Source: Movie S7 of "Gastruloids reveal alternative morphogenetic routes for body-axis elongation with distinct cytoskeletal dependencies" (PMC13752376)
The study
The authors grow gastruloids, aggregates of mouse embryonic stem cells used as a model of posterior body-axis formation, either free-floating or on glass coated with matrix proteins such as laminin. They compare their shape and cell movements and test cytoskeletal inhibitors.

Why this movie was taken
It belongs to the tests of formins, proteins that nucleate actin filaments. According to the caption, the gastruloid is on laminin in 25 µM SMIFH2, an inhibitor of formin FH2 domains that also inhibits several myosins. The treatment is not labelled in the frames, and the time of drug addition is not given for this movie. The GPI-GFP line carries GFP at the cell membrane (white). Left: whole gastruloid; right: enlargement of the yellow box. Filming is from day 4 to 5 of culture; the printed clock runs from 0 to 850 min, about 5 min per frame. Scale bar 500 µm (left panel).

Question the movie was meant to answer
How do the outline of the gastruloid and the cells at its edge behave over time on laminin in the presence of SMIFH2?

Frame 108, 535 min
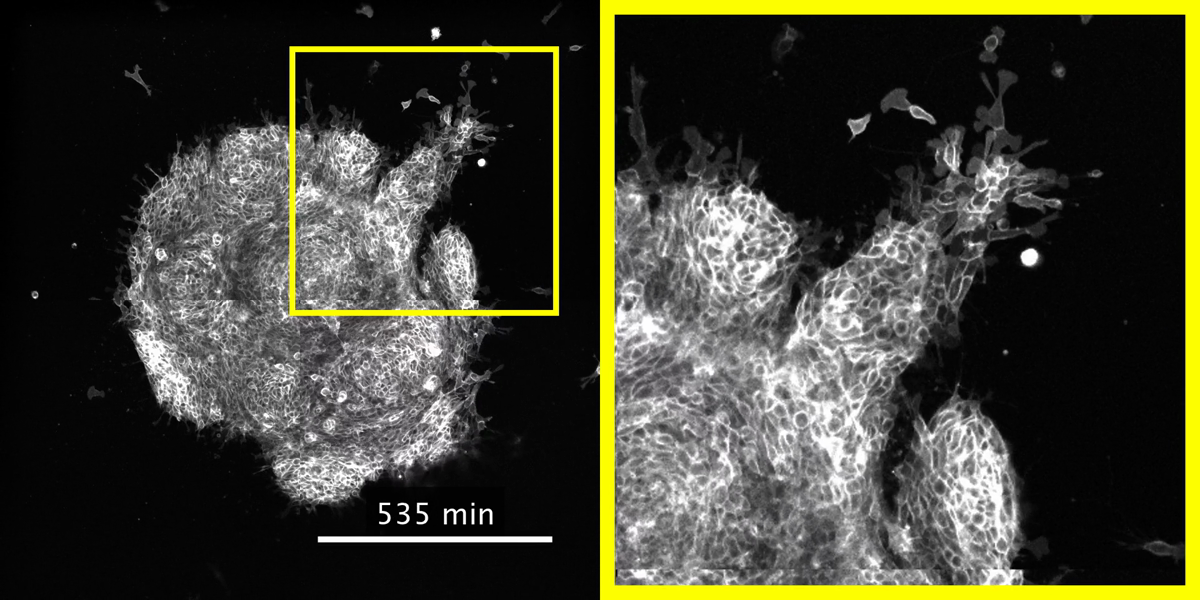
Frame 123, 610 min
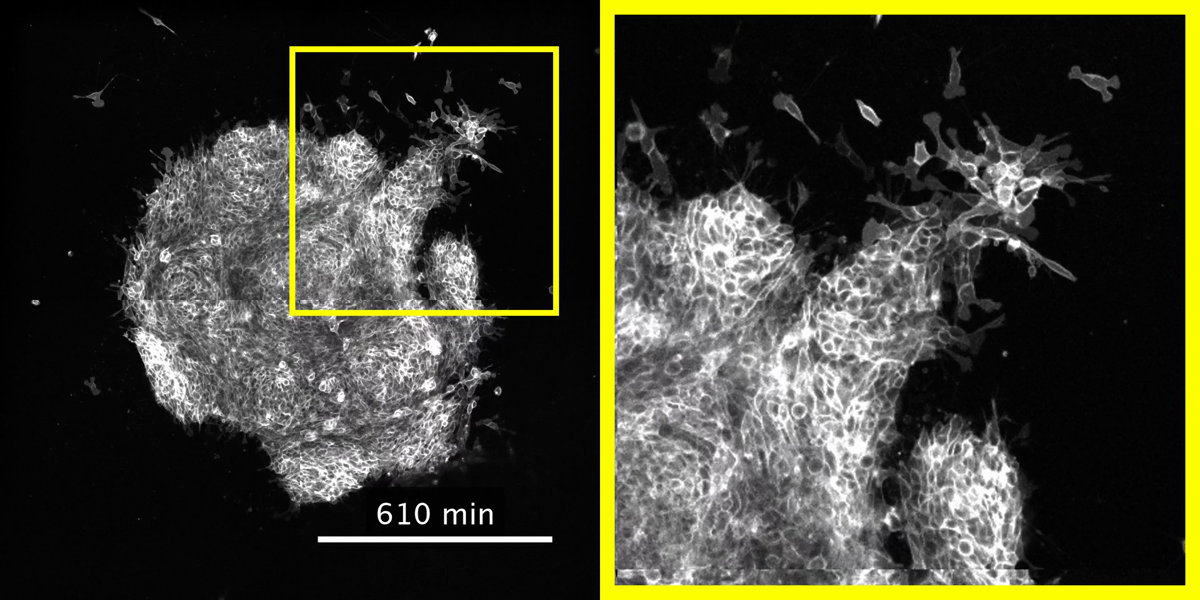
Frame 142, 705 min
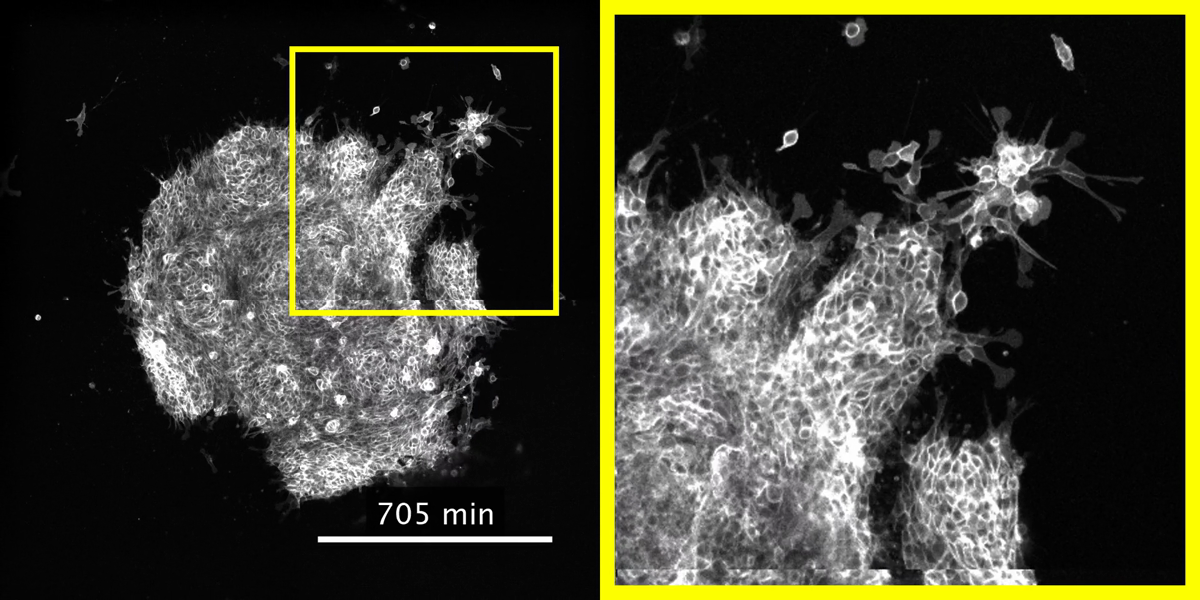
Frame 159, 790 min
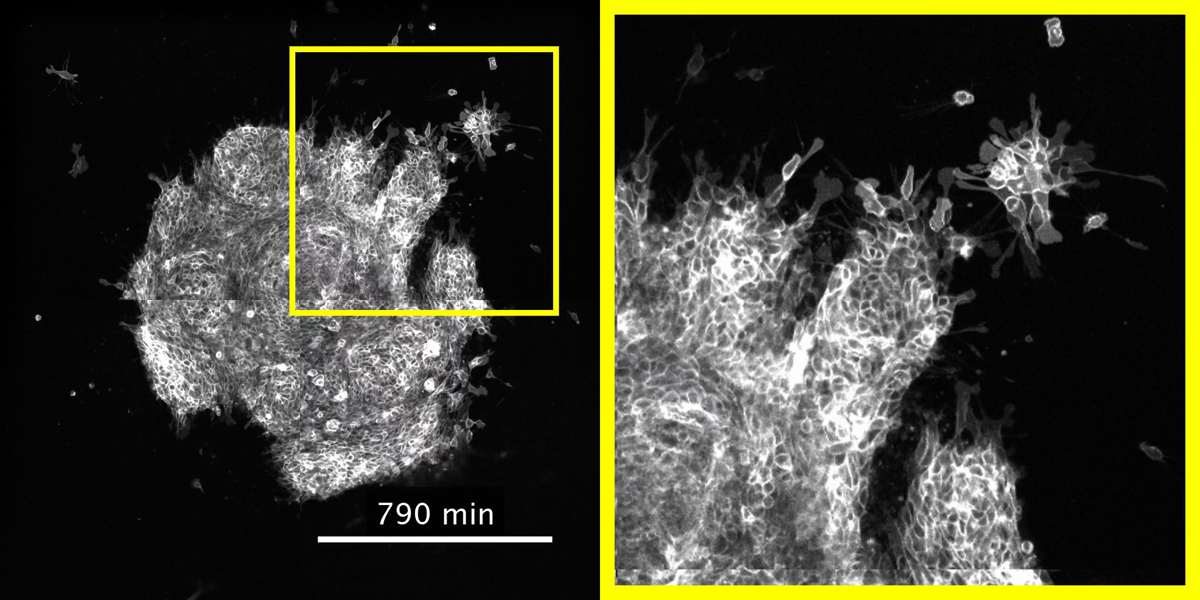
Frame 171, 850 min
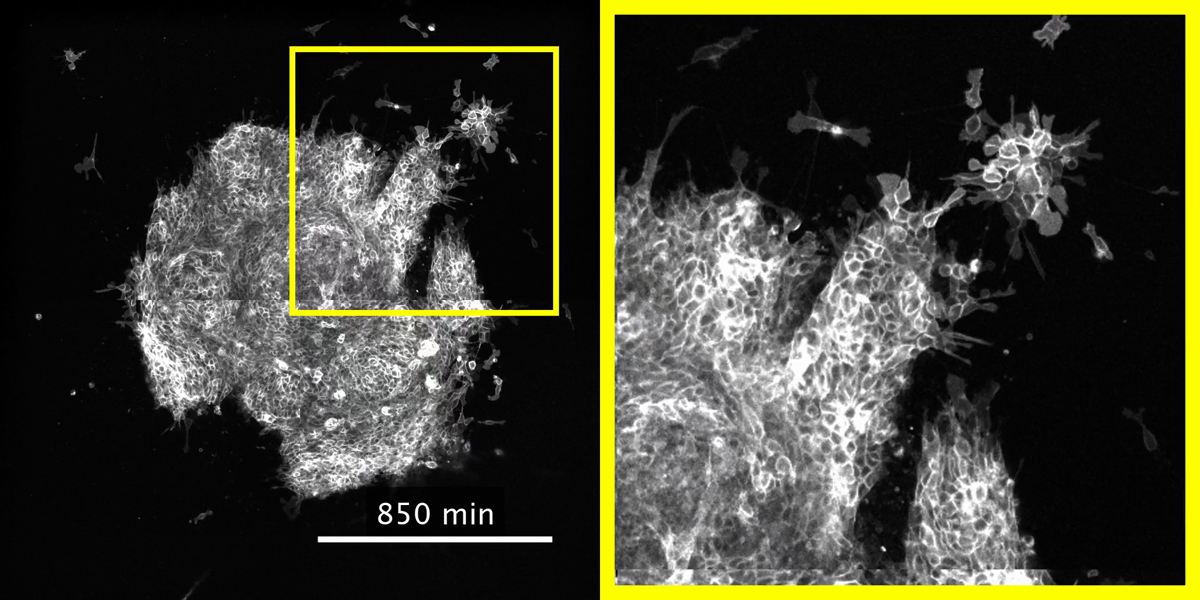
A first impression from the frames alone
Leader cells turn from a loose front into a radially symmetric island, and the tissue splits instead of extending. In the frames, the fan-tipped cells ahead of the tongue pack a small bright core of rounded cells by about 585-610 min. They then radiate stalks in all directions, including back toward the tongue, and are nearly separate by 705-790 min. Single cells keep moving but the island drifts little. Leaders normally keep a front-rear polarity set by the followers behind them (established knowledge). Inference: once the bridge thins, the group loses that polarity and becomes a small new aggregate, so SMIFH2 may weaken leader-follower coupling rather than motility. The notes describe the steps, but the switch from polarised to radial organisation could be a distinct failure mode of tongue extension. The notes mention an island in the untreated gastruloid too, so specificity is open.

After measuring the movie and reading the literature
Leading cells bunch up and break off
In one drug-treated mouse embryo model, cells at the front of a growing tongue bunched together, nearly broke off and ended with protrusions all round; a similar-looking clump formed beside a tongue in the one untreated sample, so a role for the drug is untested.

What is missing comes first: there is one SMIFH2 movie with one island, no neck-cutting experiment, no polarity or contact marker, and no comparison of drugs. Cause is therefore untested.

What is seen is this. Cells ahead of the treated tongue stay a loose fan until about 500 min. A bright core appears at about 525-595 min. The neck is 43-58 um wide through frame 140, about 30 um in frames 145-155 and nearly zero by frames 160-170; a gap opens from about 740 min between a core moving outward and a tongue that has stalled. One cell bridges it again at the end. The segmented body does not shrink, so 'packing' rests on appearance and on partly saturated brightness.

Radiality comes later than the first reader wrote. Back-pointing tips are 0.02-0.14 of those detected until frame 156 and 0.48 in frames 157-171. In free directions, front occupancy is 0.51 before and 0.48 at the end, and the back ends at 0.46, while the open arc grows from 263 to 360 degrees. I read this as free-edge protrusion: the rear becomes active because it is uncovered. Evidence against a simple version exists: front occupancy dipped to 0.31-0.40 in between, side fell from 0.55 to 0.35, and tip direction fluctuated. The island slows but still advances, 5.7 um/h by its brightest point and about 9-10 um/h by its body centroid.

Controls do not settle the drug's role. Tip pinch-off was seen in 1 of 1 SMIFH2 tongue and at 0 of 1 untreated and 0 of 1 CK666 stream tips enlarged. In the untreated movie a cluster attached to a stream's flank separates and looks compact and all-round. The numbers support that likeness only weakly: its back occupancy ends at 0.20 against 0.36 in front, and its tips were already back-pointing earlier. Detached clumps also appear in the control panel of S4.

The paper reports fewer streams, less spreading and shorter filopodia under SMIFH2 (Figs S9 and S13) and no such island in the passages read; main Fig. 4 could not be viewed. Radial free-edge polarity is known in neural crest clusters. What remains new is one example in a laminin gastruloid. Counting tip separations across treatments, and cutting untreated necks, would decide the rest.

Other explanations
SMIFH2 weakens leader-follower coupling and the tip pinches off (about 22%). For: pinch-off in 1 of 1 SMIFH2 tongue, 0 of 1 untreated and 0 of 1 CK666 stream enlarged; the untreated front advances as a broad sheet, 363 to 133 px over about 630 min, about 21 um/h, then plateaus; the paper says SMIFH2 blocks streams. Against: one event per condition; similar-looking island without drug; drug onset unknown for this movie; SMIFH2 also hits myosins (paper; PMC8121067 abstract).
Tissue behind fails and the tip is left behind (about 15%). For: in the kymograph the rear front is stationary or slightly retreating while the core advances; bright rounded cells near the neck. Against: tongue cells look intact; no death marker.
Cohesive rounding of a distinct cell group (about 6%). For: the core appears before separation. Against: body area constant; it keeps protruding; no fate or adhesion marker.
Artefact of projection, stitching or saturation (about 2%). The seam is away from the island and frames are continuous; saturation affects core brightness.

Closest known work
Nearest opened: PMC2913244 (passages), Xenopus neural crest clusters with radial polarity and large free-edge protrusions, dependent on N-cadherin contacts. Same: free-edge rule, radial cluster without external bias. Differs: cell type, no shedding from a tongue, no formin inhibitor. Left as new: one example in a laminin gastruloid of a tip group nearly shed and then radial.
PMC7862658 (opened, passages): Drosophila testis myotubes move as a cohesive filopodial cluster; SMIFH2 contracts cells and disrupts migration; actin cables support cluster integrity. Differs: no leader island in the passages read.
PMC6718686 (opened, passages): Misshapen loss lets border-cell clusters protrude in several places. Differs: clusters fail to detach.
PMC11360141 (abstract only): polarised leader and follower rows in Xenopus mesendoderm.
PMC8121067 (abstract only): SMIFH2 inhibits myosins.
PMC9184589 (abstract only): collective detachment from tumour fronts.
PMC13752376 (source, opened).

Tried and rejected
Tip counting misses thin stalks and finds about 1 tip/frame late in S2, so it cannot show a switch there. The first ray analysis returned nothing and was rerun smaller. Per-frame dense-front values jump (219 to 99 um) because the threshold skips the thin neck; only the kymograph shape is used. Not supported: radial by 585-610 min (tips mostly outward or sideways until frame 156); loss of an outward bias at the front itself (front occupancy similar before and at the end, but it dipped between); packing as smaller body area (unchanged). Dropped from my first version: that S2 measurably repeats the switch and that all its sectors fill equally; back 0.20 against front 0.36 says otherwise. Drug specificity is untested, not disproved.

